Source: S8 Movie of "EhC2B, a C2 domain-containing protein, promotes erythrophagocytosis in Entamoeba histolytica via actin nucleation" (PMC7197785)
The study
The authors study EhC2B, a C2 domain-containing protein of the parasitic amoeba Entamoeba histolytica with a proline-rich C-terminal region, and test its binding partners, its location in the amoeba, its part in the uptake of red blood cells and whether it affects actin assembly.

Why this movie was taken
It is one of a set of cell-free reactions with purified proteins, filmed by TIRF microscopy; there are no cells. Here 0.1 µM rabbit muscle actin is mixed with 0.1 µM full-length EhC2B (tagged with MBP and His) in polymerization buffer, on poly-L-lysine coated glass. Sister movies have buffer only, the C2 domain alone, mDia1 (a known actin nucleator) or MBP alone. The single grey channel is 30 nM Alexa-568 phalloidin, which labels actin filaments. One panel, labelled EhC2B; one image per minute, printed clock 0 to 30 min; printed scale bar 10 µm. The paper does not explain the broad stripes and rings in the first frame.

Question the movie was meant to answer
Do actin filaments form in the presence of full-length EhC2B, and if so when, how many, and how do they change over time?

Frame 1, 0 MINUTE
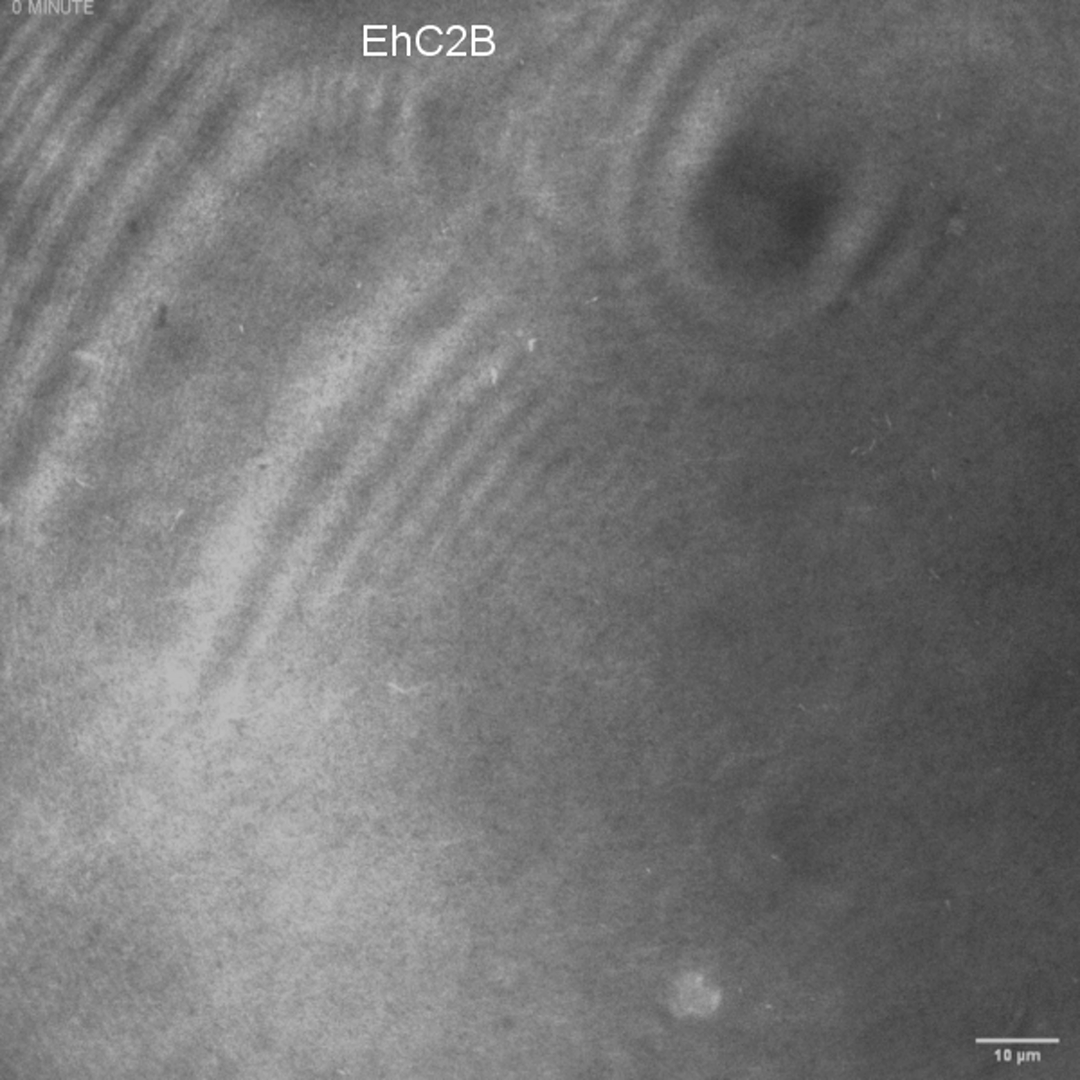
This is actin assembly reduced to purified parts. Actin monomers join filaments readily once a seed of about three subunits exists, but such small oligomers fall apart quickly, so nucleation is the slow step. At 0.1 µM, actin sits near the critical concentration known for barbed ends, so few filaments should form unaided. A nucleator such as the formin mDia1 stabilises the seed; the test is whether full-length EhC2B, with its C2 domain and proline-rich tail, also raises filament number. Phalloidin binds between subunits of assembled actin and reports filaments, but it also slows their disassembly and can favour nucleation, while poly-L-lysine holds filaments to the glass and may help them form. The sister controls are therefore essential.

Assembly at the surface is still sparse: a few scattered threads, mostly about 1–3 µm long, some slightly bent or clustered, stand out from a diffuse haze. They are probably short filaments or small bundles, formed before imaging began or carried over as seeds; this frame cannot tell which, nor credit EhC2B. The haze is probably unbound phalloidin under uneven illumination, and the stripes and rings look like optical interference, so neither should be read as actin structure.

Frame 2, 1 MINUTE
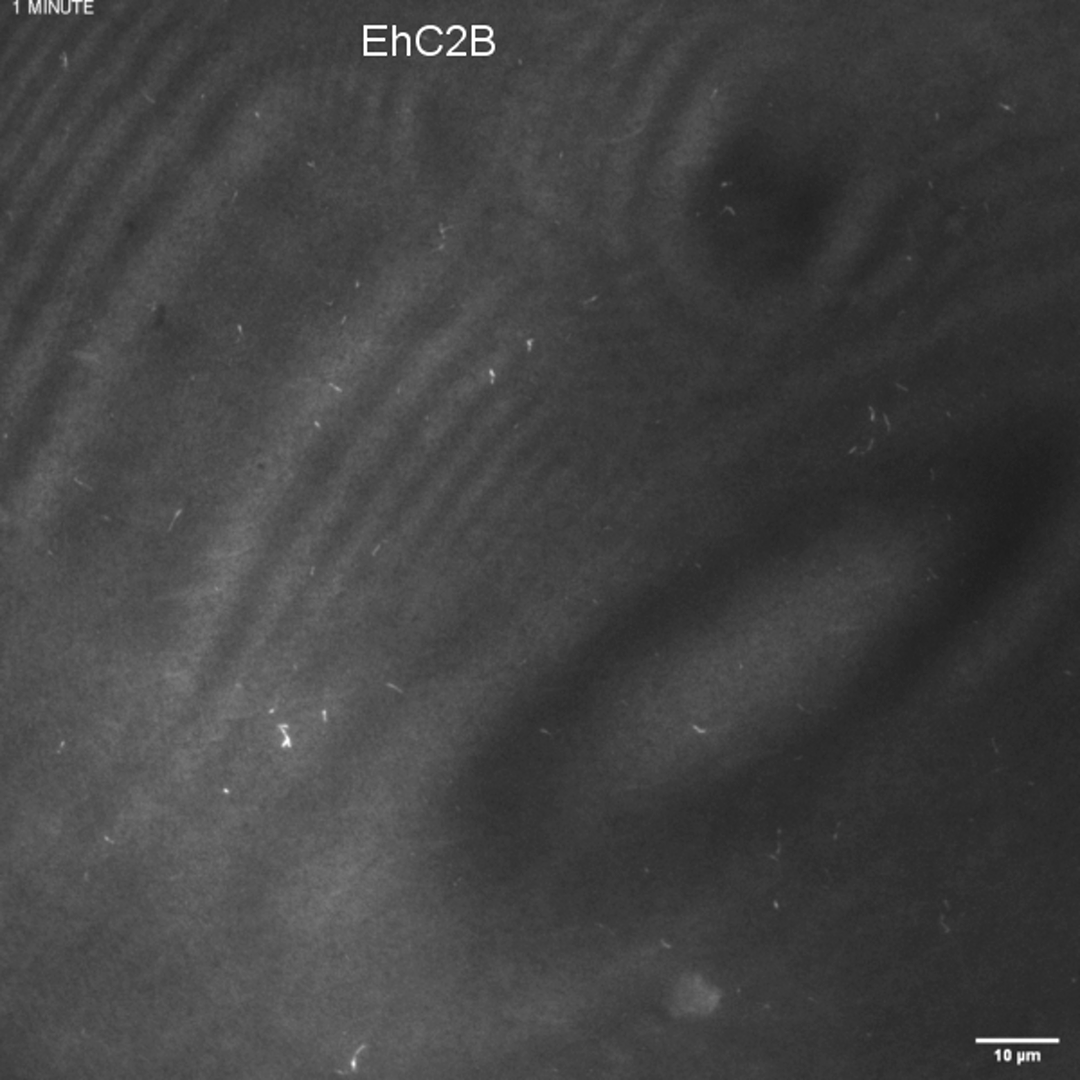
More actin filaments are now held at the glass, while those already present have hardly lengthened. Several earlier threads remain in place, so the surface holds them firmly. New ones, including a bright clump, lie where none was evident before, and most are still about 1–3 µm long. The haze has dimmed relative to the filaments, so part of the apparent gain is probably better contrast.

The speed argues against each new thread having nucleated and grown within this minute. From known barbed-end rates, 0.1 µM actin should add only about 0.2 µm per minute even if phalloidin blocks subunit loss. A 2 µm filament holds roughly 740 subunits and would need about ten minutes. More likely, filaments already assembled in the mix are settling and sticking, with phalloidin labelling them more fully. EhC2B could have promoted their earlier nucleation or be clustering them, but this interval shows neither.

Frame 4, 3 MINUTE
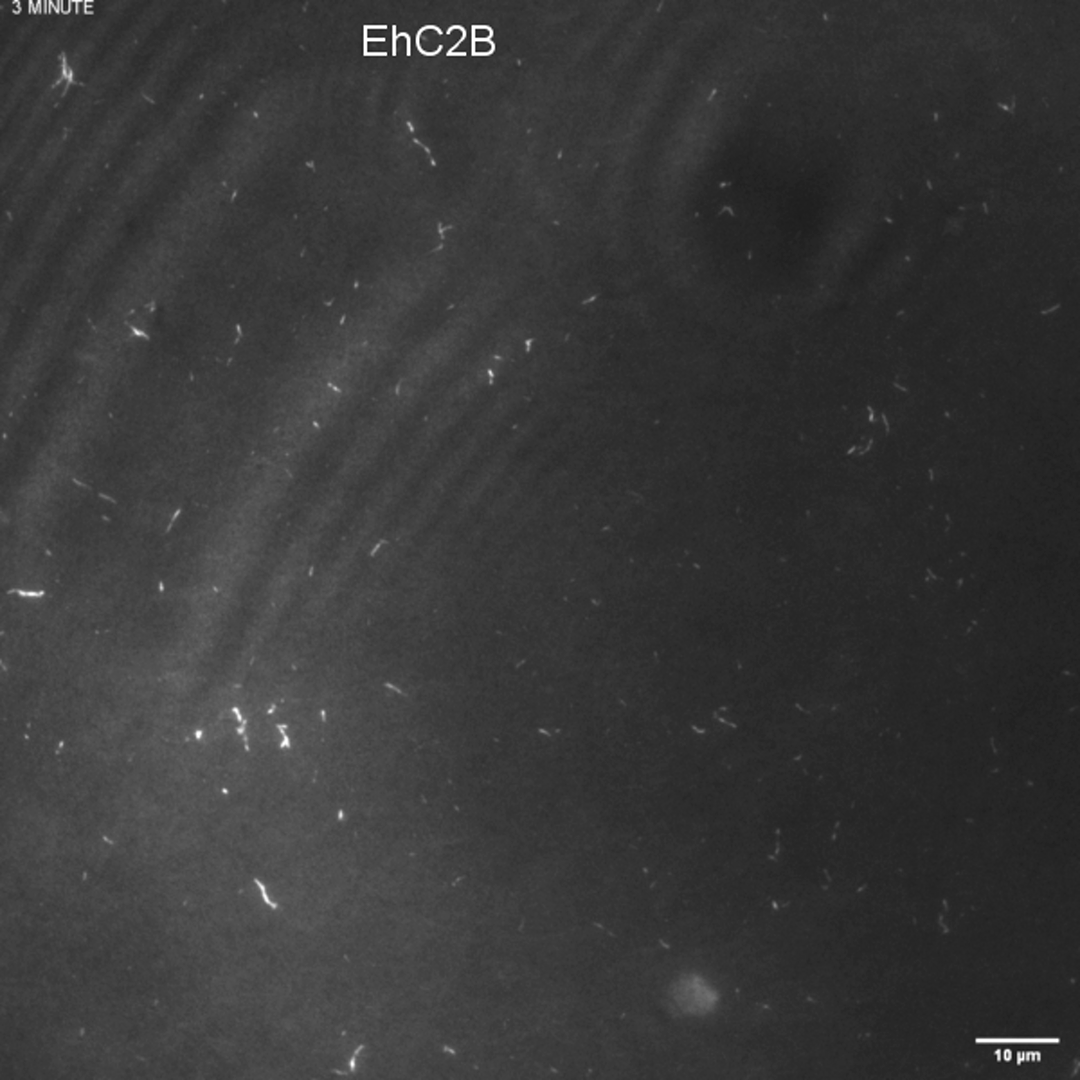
Surface-bound actin is still increasing, in two ways. Several bright rods and a beaded chain, about 4–6 µm long, appear whole by 2 minutes and then stay the same length. Growth adds at most about 0.2 µm per minute, so these were probably assembled in solution and landed. Between 2 and 3 minutes a small thread becomes a branched-looking cluster about 5 µm across, probably because other filaments stuck to it or beside it.

Most newcomers are different: faint pieces of about 1 µm or less, many of which brighten gradually instead of arriving at full strength. The attached rods also brighten without lengthening, so fuller phalloidin labelling or a clearing view explains part of this. Yet the pieces more than double in two minutes, from about 80 to 190, which is more than falling haze alone should reveal. New filaments may therefore be nucleating, at the glass or nearby, although landing fragments would look similar.

The brightest structures are probably several filaments held together, by EhC2B or by positively charged poly-L-lysine. Beading alone does not show this, because sparse phalloidin labels even single filaments unevenly (PMC12305204).

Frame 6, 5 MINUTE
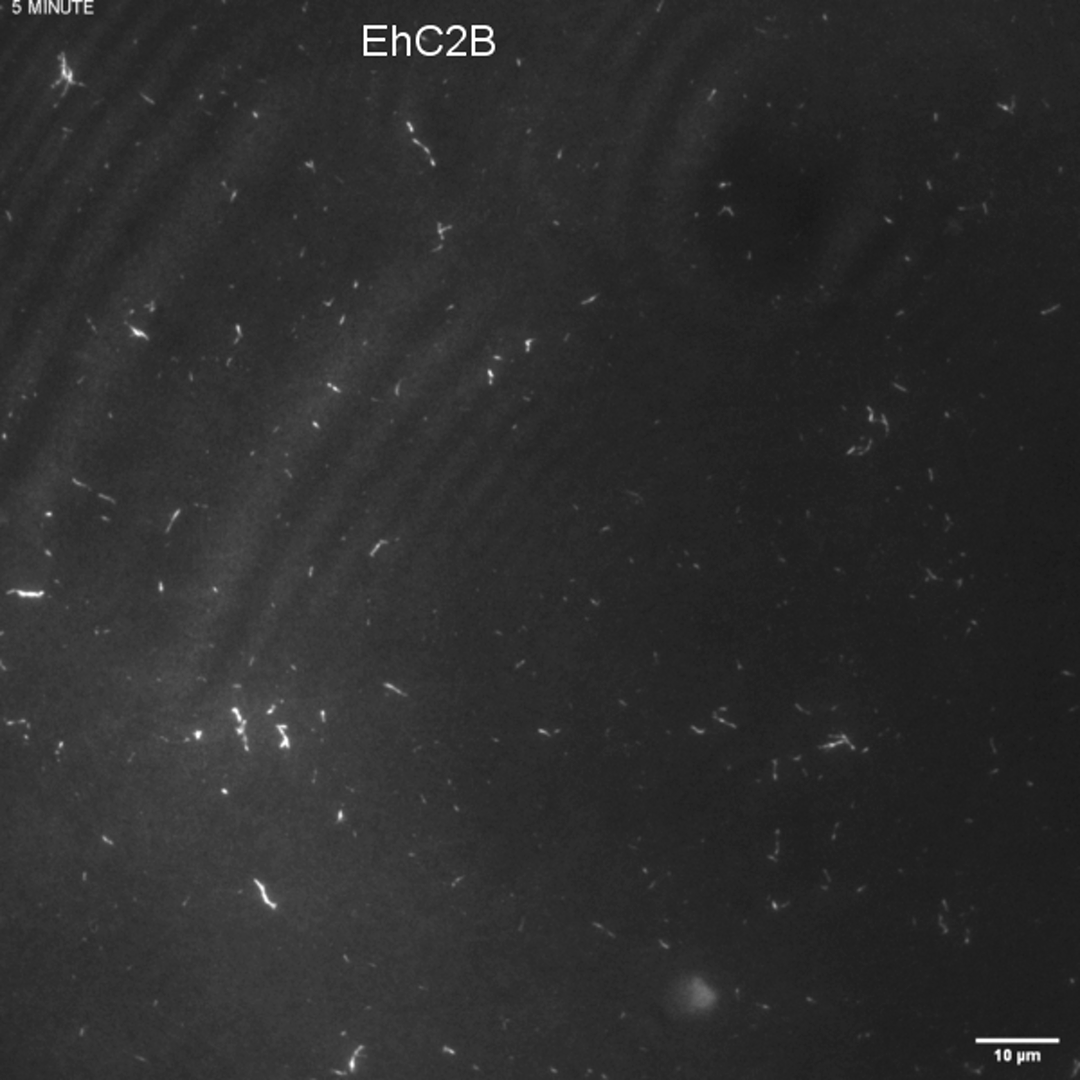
Actin filaments are still gaining rapidly in number on the glass, while those already attached neither lengthen visibly nor leave. The detectable pieces rise from about 190 at 3 minutes to nearly 300, mostly short ones of about 1 µm or less spread across the field. Many brighten over several minutes at almost constant length, through fuller labelling, growth too small to resolve, or further pieces joining; nucleation and landing both remain possible. The clearest whole arrival is a branched-looking cluster about 4 µm across, absent at 3 minutes, present by 4 and unchanged at 5. Without Arp2/3, which makes true branches elsewhere, these are probably filaments crossing or sticking together.

The constant length needs no special block. With published barbed-end rates, 0.1 µM actin adds about 1.2 subunits per second and loses about 1.4, so it lies close to or just below the critical concentration (PMC4375888). Rods in place since 2 minutes could have gained about 0.6 µm only if phalloidin stopped all loss. Phalloidin and the sticky surface probably explain why they persist. Number rising faster than length is what extra nucleation by EhC2B would predict, but landing alone could give the same result.

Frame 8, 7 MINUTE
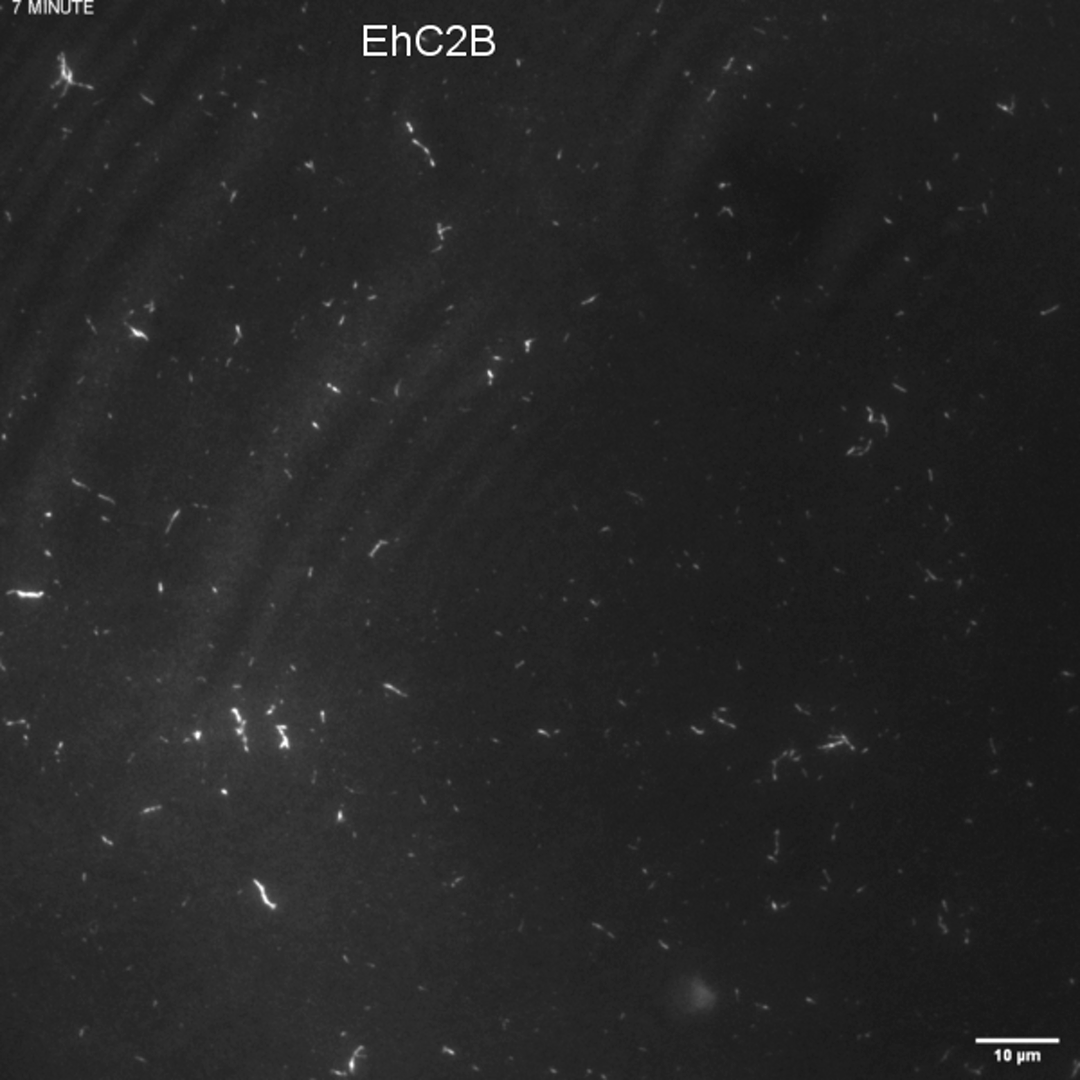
The early rise in attached actin is levelling off. The short pieces have nearly stopped brightening and their number is settling at a little over 300, with only a few clear arrivals in two minutes. A filament about 2.5 µm long appears whole at 6 minutes below the bright clusters and is unchanged at 7. Also by 6 minutes, a curved group joins short threads beside the older branched-looking cluster, probably a tangle landing on or near them. A few shorter pieces follow by 7 minutes, and these could still be newly nucleated. In one tangle an arm has swung out or extended sideways, so it is probably tethered only in part.

Rods attached since 2 minutes keep their length. With subunit loss fully blocked they could have gained about 1 µm, which would be easy to see, so phalloidin at this low dose is probably not driving net growth, free monomer is scarce, or the ends are hindered by the surface or a bound protein. An early burst in number followed by a plateau, with steady length, is compatible with nucleation by EhC2B that soon exhausts the usable actin, but does not demonstrate it.

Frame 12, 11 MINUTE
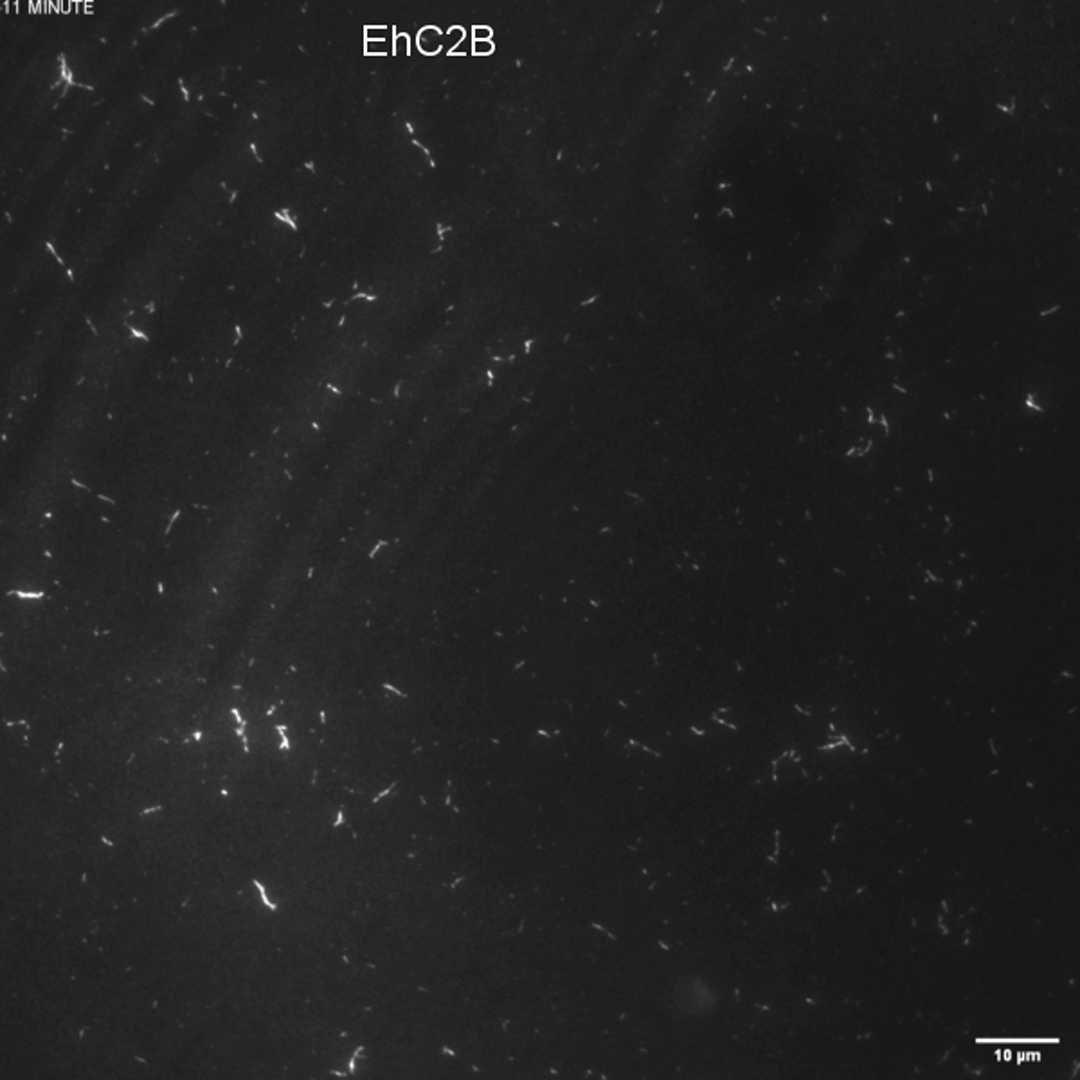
Filaments assembled in solution are still feeding the surface, and they come in bursts, so the slowdown I noted at 7 minutes was a lull. Only a few short pieces are added by 8 minutes, but a straight thread nearly 4 µm long appears whole by 9. Then several bright ones appear together by 10, mostly in one region, including a two-part thread about 5 µm long and a rod nearly 4 µm long. By 11 the rod has a side arm, a curved filament nearby extends, and two more filaments of about 3 and 4.5 µm show up far away, on the opposite half of the field. The arm and the extension probably reflect further pieces joining or loose ends settling. Unlike the short pieces of the first minutes, these long ones reach nearly full brightness within a minute, as expected for filaments already labelled in solution.

Even with subunit loss blocked, eleven minutes of growth would give only about 2 µm, so the long threads are probably carried over or made by shorter filaments joining end to end. The gap in the two-part thread could also be uneven phalloidin labelling. Rods attached since 2 minutes have not lengthened. EhC2B may raise filament number or gather filaments, but only the controls can separate that from actin alone.

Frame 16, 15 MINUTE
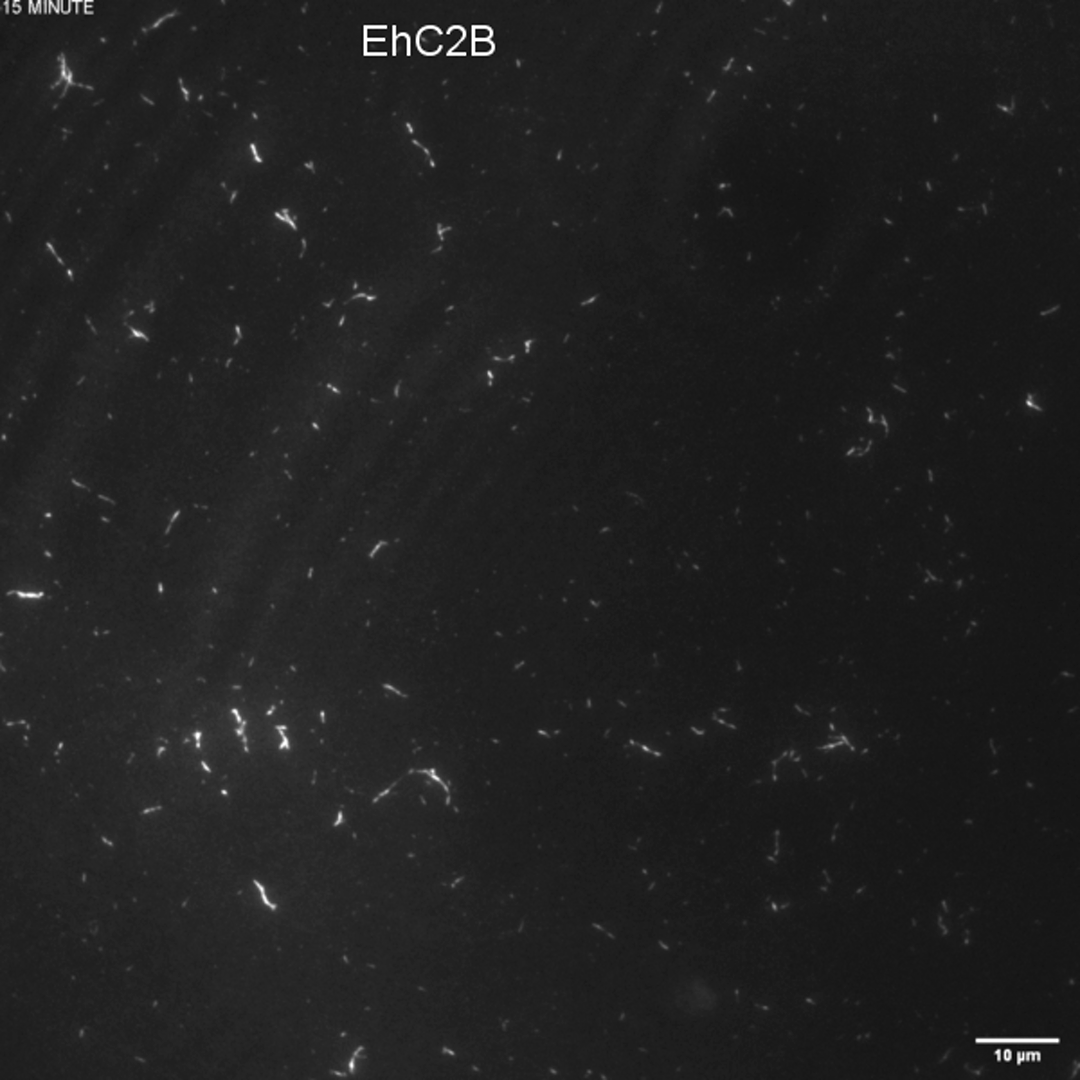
Assembled actin is now landing largely on or beside filaments already attached, so structures grow by joining more than by adding subunits. By 12 minutes a curved filament several micrometres long bridges a straight thread and a group of short pieces, forming an arch roughly 10 µm across that then keeps its shape. Elongation of at most about 0.2 µm per minute cannot fill that gap in one minute, so a flexible filament probably landed across it, perhaps annealing end to end.

By 13 minutes a 2–3 µm thread becomes much brighter while lengthening little, as expected if a second filament lies alongside it or if it settles closer to the glass, where TIRF excites it more strongly. Short pieces gather below an older bright clump at 14–15 minutes.

This pattern makes side-by-side association more likely, and EhC2B could promote it. It is not required, however: bright clumps also build up by 15 minutes in the buffer-only reaction on the same coating, and tangles in the MBP one. The older rods remain unchanged, and nothing here shows new nucleation.

